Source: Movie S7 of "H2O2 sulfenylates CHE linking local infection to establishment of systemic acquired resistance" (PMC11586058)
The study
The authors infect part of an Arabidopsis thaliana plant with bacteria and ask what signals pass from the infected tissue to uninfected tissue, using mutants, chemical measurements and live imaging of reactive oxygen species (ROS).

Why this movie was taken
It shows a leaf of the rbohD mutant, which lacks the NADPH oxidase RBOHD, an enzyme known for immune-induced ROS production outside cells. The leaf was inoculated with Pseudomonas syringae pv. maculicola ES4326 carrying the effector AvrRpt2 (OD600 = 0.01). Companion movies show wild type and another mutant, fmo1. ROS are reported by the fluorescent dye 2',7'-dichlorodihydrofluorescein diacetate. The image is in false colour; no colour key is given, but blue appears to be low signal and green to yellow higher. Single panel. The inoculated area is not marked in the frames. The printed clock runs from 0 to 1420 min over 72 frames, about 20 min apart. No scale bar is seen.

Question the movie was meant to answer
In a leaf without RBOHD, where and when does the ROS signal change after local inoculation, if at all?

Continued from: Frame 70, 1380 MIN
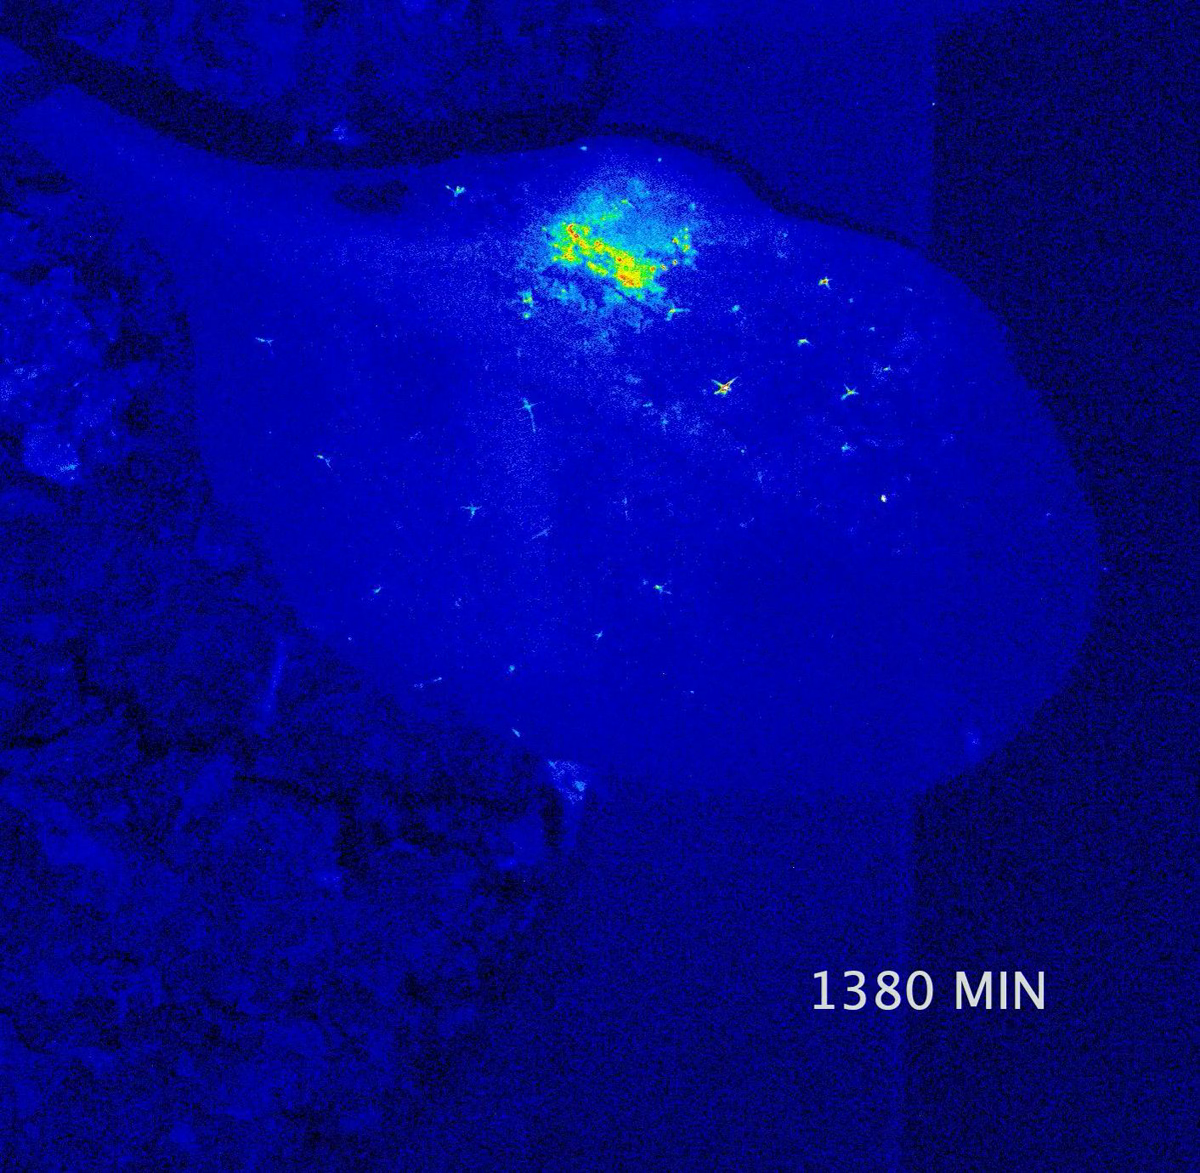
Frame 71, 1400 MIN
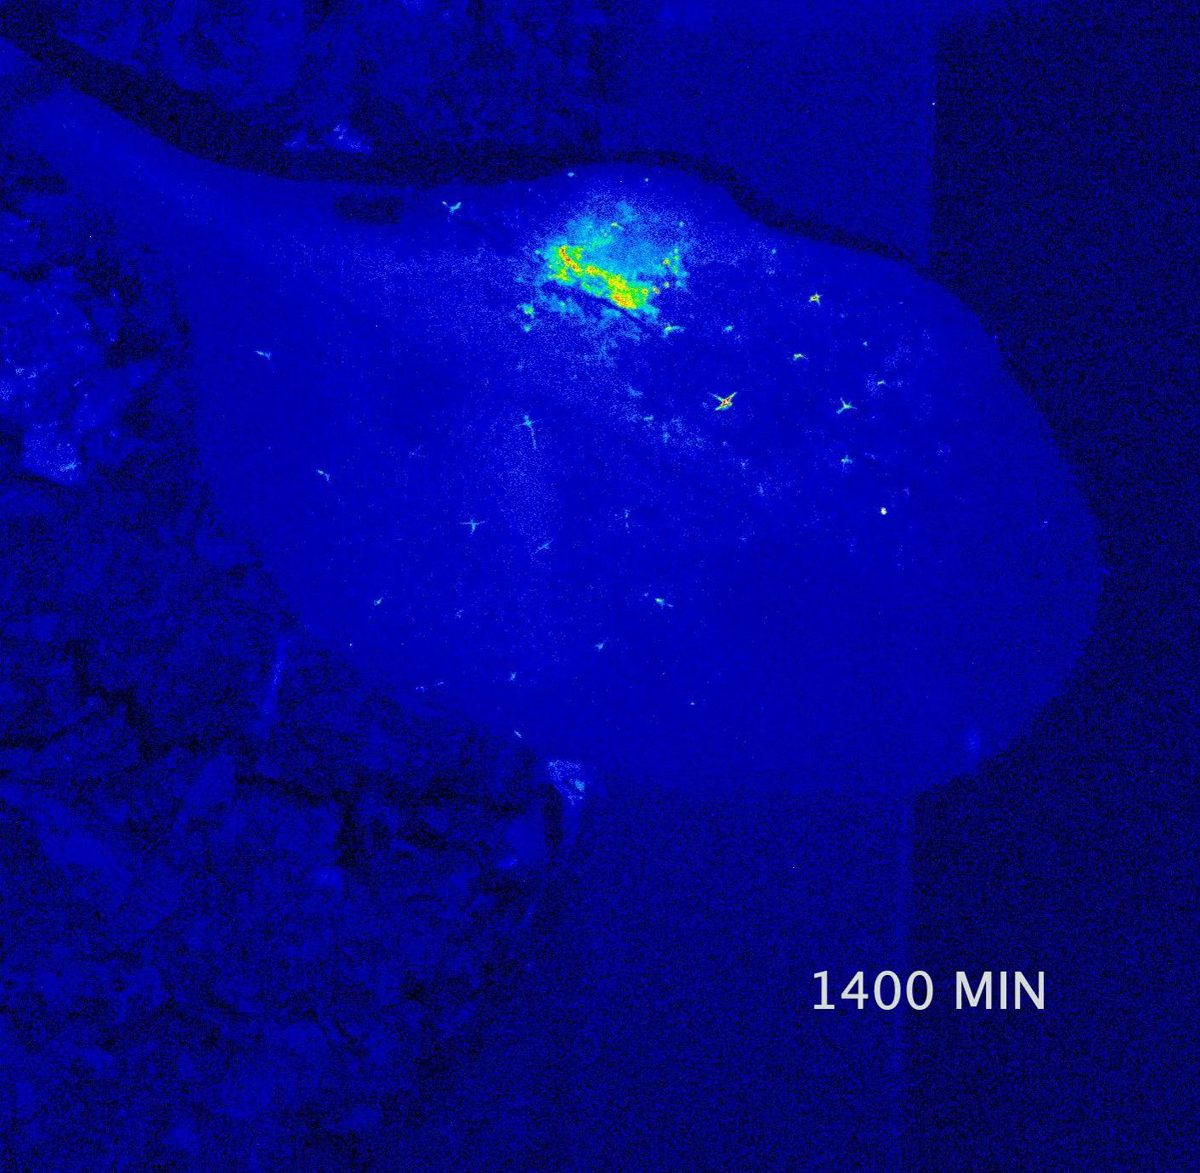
The inoculated side of the *rbohD* blade is bending while oxidation in the patch stays about level. In this one interval, the leaf margin beside the patch moves inward and the patch narrows from margin to midrib. Mid-blade trichomes shift less and the tip hardly moves, so part of the deformation is concentrated near the responding tissue. Cells that collapse and lose water in a hypersensitive lesion would pull the blade inward like this, but ordinary leaf curling remains possible.

The strongly oxidised band on the midrib-facing side persists, now bordered by a sharper, straighter dark line. This looks more like a crease or a small vein than a row of cells that lost dye, so my earlier reading of the darker gaps probably does not apply to this one. The narrower band need not mean less ROS, because tilt also foreshortens it.

Outer tissue keeps only its faint mottling, with no renewed spread, and the midrib and petiole stay quiet.

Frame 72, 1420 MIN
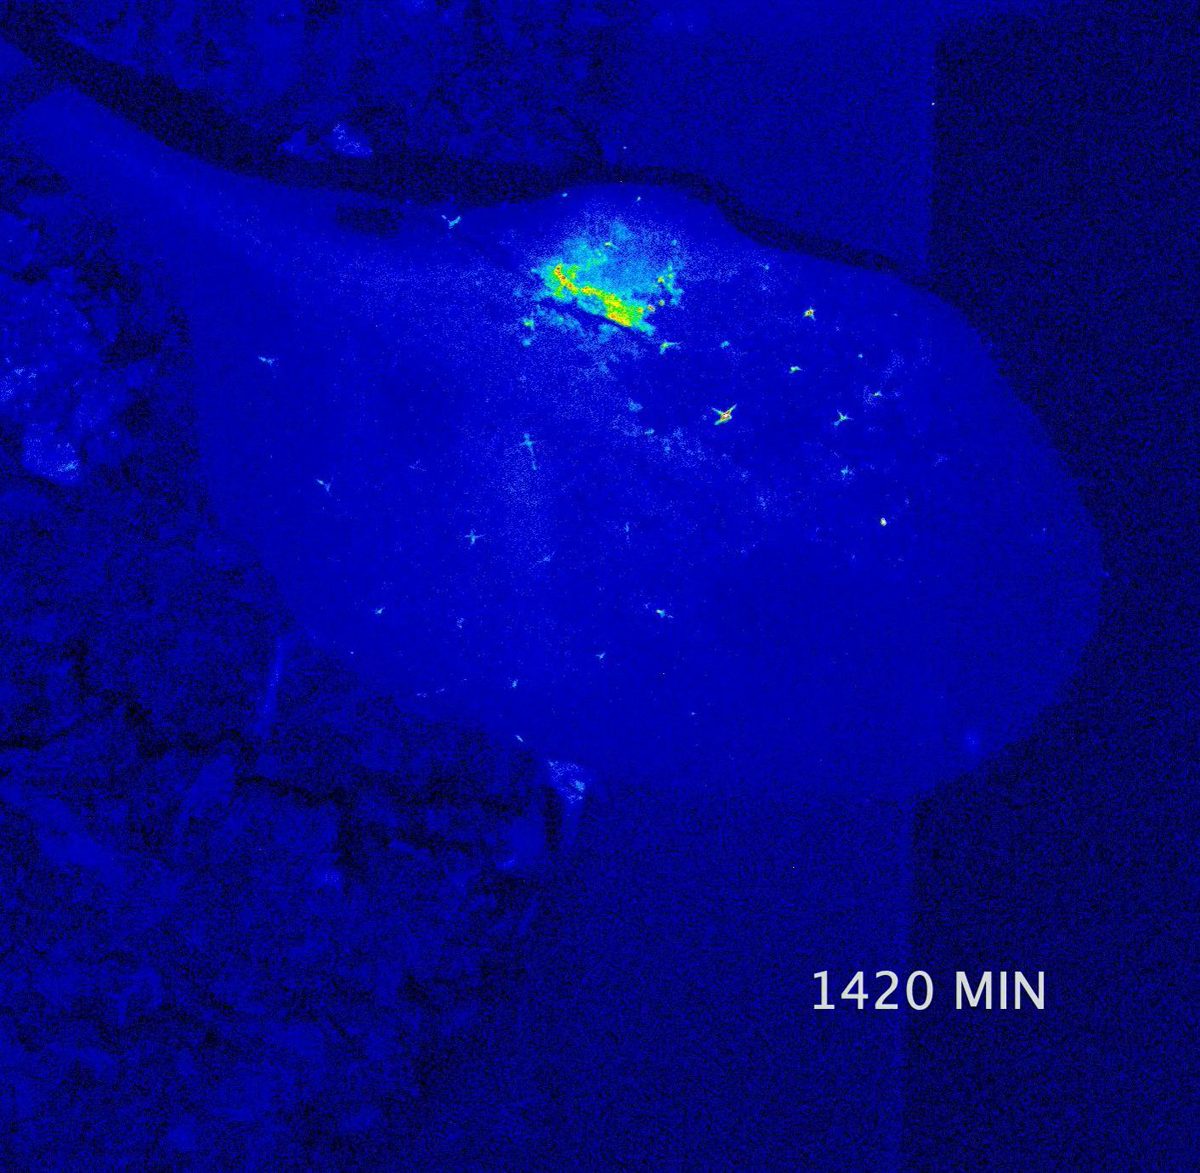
The *rbohD* leaf ends the movie with persistent local oxidation: cells along the midrib-facing side of the patch keep a strong dye signal, with only a slight loss in the brightest spots, too small to call a decline. The outer tissue keeps faint flecks and shows no renewed wave.

The blade continues to bend. The margin beside the patch moves inward again, but mid-blade trichomes now move nearly as far while the tip stays almost still, so the movement is broader than I suggested at 1400 min. That weakens collapse of the patch as its sole cause; drooping or water loss across the blade could contribute. The dark line persists and seems to continue faintly toward the petiole-side margin, which supports a fold or vein.

Overall, sources other than RBOHD probably sustain local ROS and a late, transient response in the same half-blade. The petiole carries only a faint, even haze that grew while the leaf bent, and no distinct signal travels along it or the midrib. What RBOHD normally adds can be judged only against wild type.

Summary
In wild-type Arabidopsis, RPS2 recognises AvrRpt2's attack on RIN4, and RBOHD supplies most infection-induced ROS (PMC3974866). This *rbohD* leaf still becomes oxidised, so RBOHF, peroxidases or failing chloroplasts probably contribute; in other work, cytosolic oxidation after bacterial signals was largely independent of RBOHD (PMC10069903). Dye uptake by damaged cells and autofluorescence remain possible.

A faint two-lobed patch near one margin, probably the inoculation site, is already present at 0 min and rises slowly. Sharp points, possibly single cells, build up by 280-380 min and mostly fade by 440-560 min. From about 600 min the patch climbs faster, forming strongly oxidised clusters by 920 min.

From about 960-1000 min, mottled oxidation appears across the same half-blade, first on the petiole side, then toward the midrib, then toward the tip by 1120 min. It begins to fade from about 1100 min near the patch and later farther out. The inoculated half narrows in view as it bends, mostly between 1000 and 1120 min. The core dips near 1120-1140 min, recovers by 1240 min and persists to 1420 min. The petiole gains only a faint haze after about 1160 min.

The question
Without RBOHD, the ROS-dye signal still changes. It rises mainly in the marginal patch, slowly at first and faster after about 600 min (compare 0, 380 and 920 min). A weaker, mostly transient response then occupies the surrounding half-blade, largely bounded by the midrib. No distinct signal travels along the midrib or petiole.

The companion wild-type leaf differs. There, oxidation fills the inoculated half, becomes strong in the petiole between about 900 and 1100 min, crosses the midrib with veins outlined by 1240-1420 min, and does not fade. In the *fmo1* leaf, oxidation also spreads widely through the blade and keeps rising. So spread and persistence in the blade, and the petiole signal, are what this *rbohD* leaf lacks most clearly. That fits a role for RBOHD in relaying ROS, but it is one leaf each, with separate display scales.

The movie answers partly. The inoculated area is unmarked, so late spread cannot be separated from late responses in infiltrated tissue. There is no mock-inoculated leaf, and other leaves are not followed.

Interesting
1. The late oxidation moves outward over about two hours, begins to fade in roughly the same order, and largely stops at the midrib. It fades almost fully past the large trichome but only by about half on the petiole side. Cell-to-cell recruitment could explain this, as could graded bacterial exposure. The pattern is fairly sure, its cause is not. Tagged bacteria, a marked infiltration boundary and a mock control would separate them.

2. Sharp points within and beside the lobes each last roughly one to three hours, yet nearby clusters keep their signal for far longer. Early-responding cells may die and leak dye while neighbours survive; bleaching is unlikely, since nearby trichomes stay steady. Confidence is moderate. Higher-magnification imaging with a death stain and a genetically encoded hydrogen peroxide sensor would test this.

3. The largest trichome about doubles its displayed signal between 920 and 1420 min, and other trichomes on the bending half also brighten, while most followed on the opposite half change little. Trichomes might respond to signals from the blade, but the rise starts as the blade tilts, so angle and autofluorescence could look the same. Confidence is low. Dye-free and mock-inoculated leaves, with three-dimensional imaging of a ROS sensor in trichomes, would help.

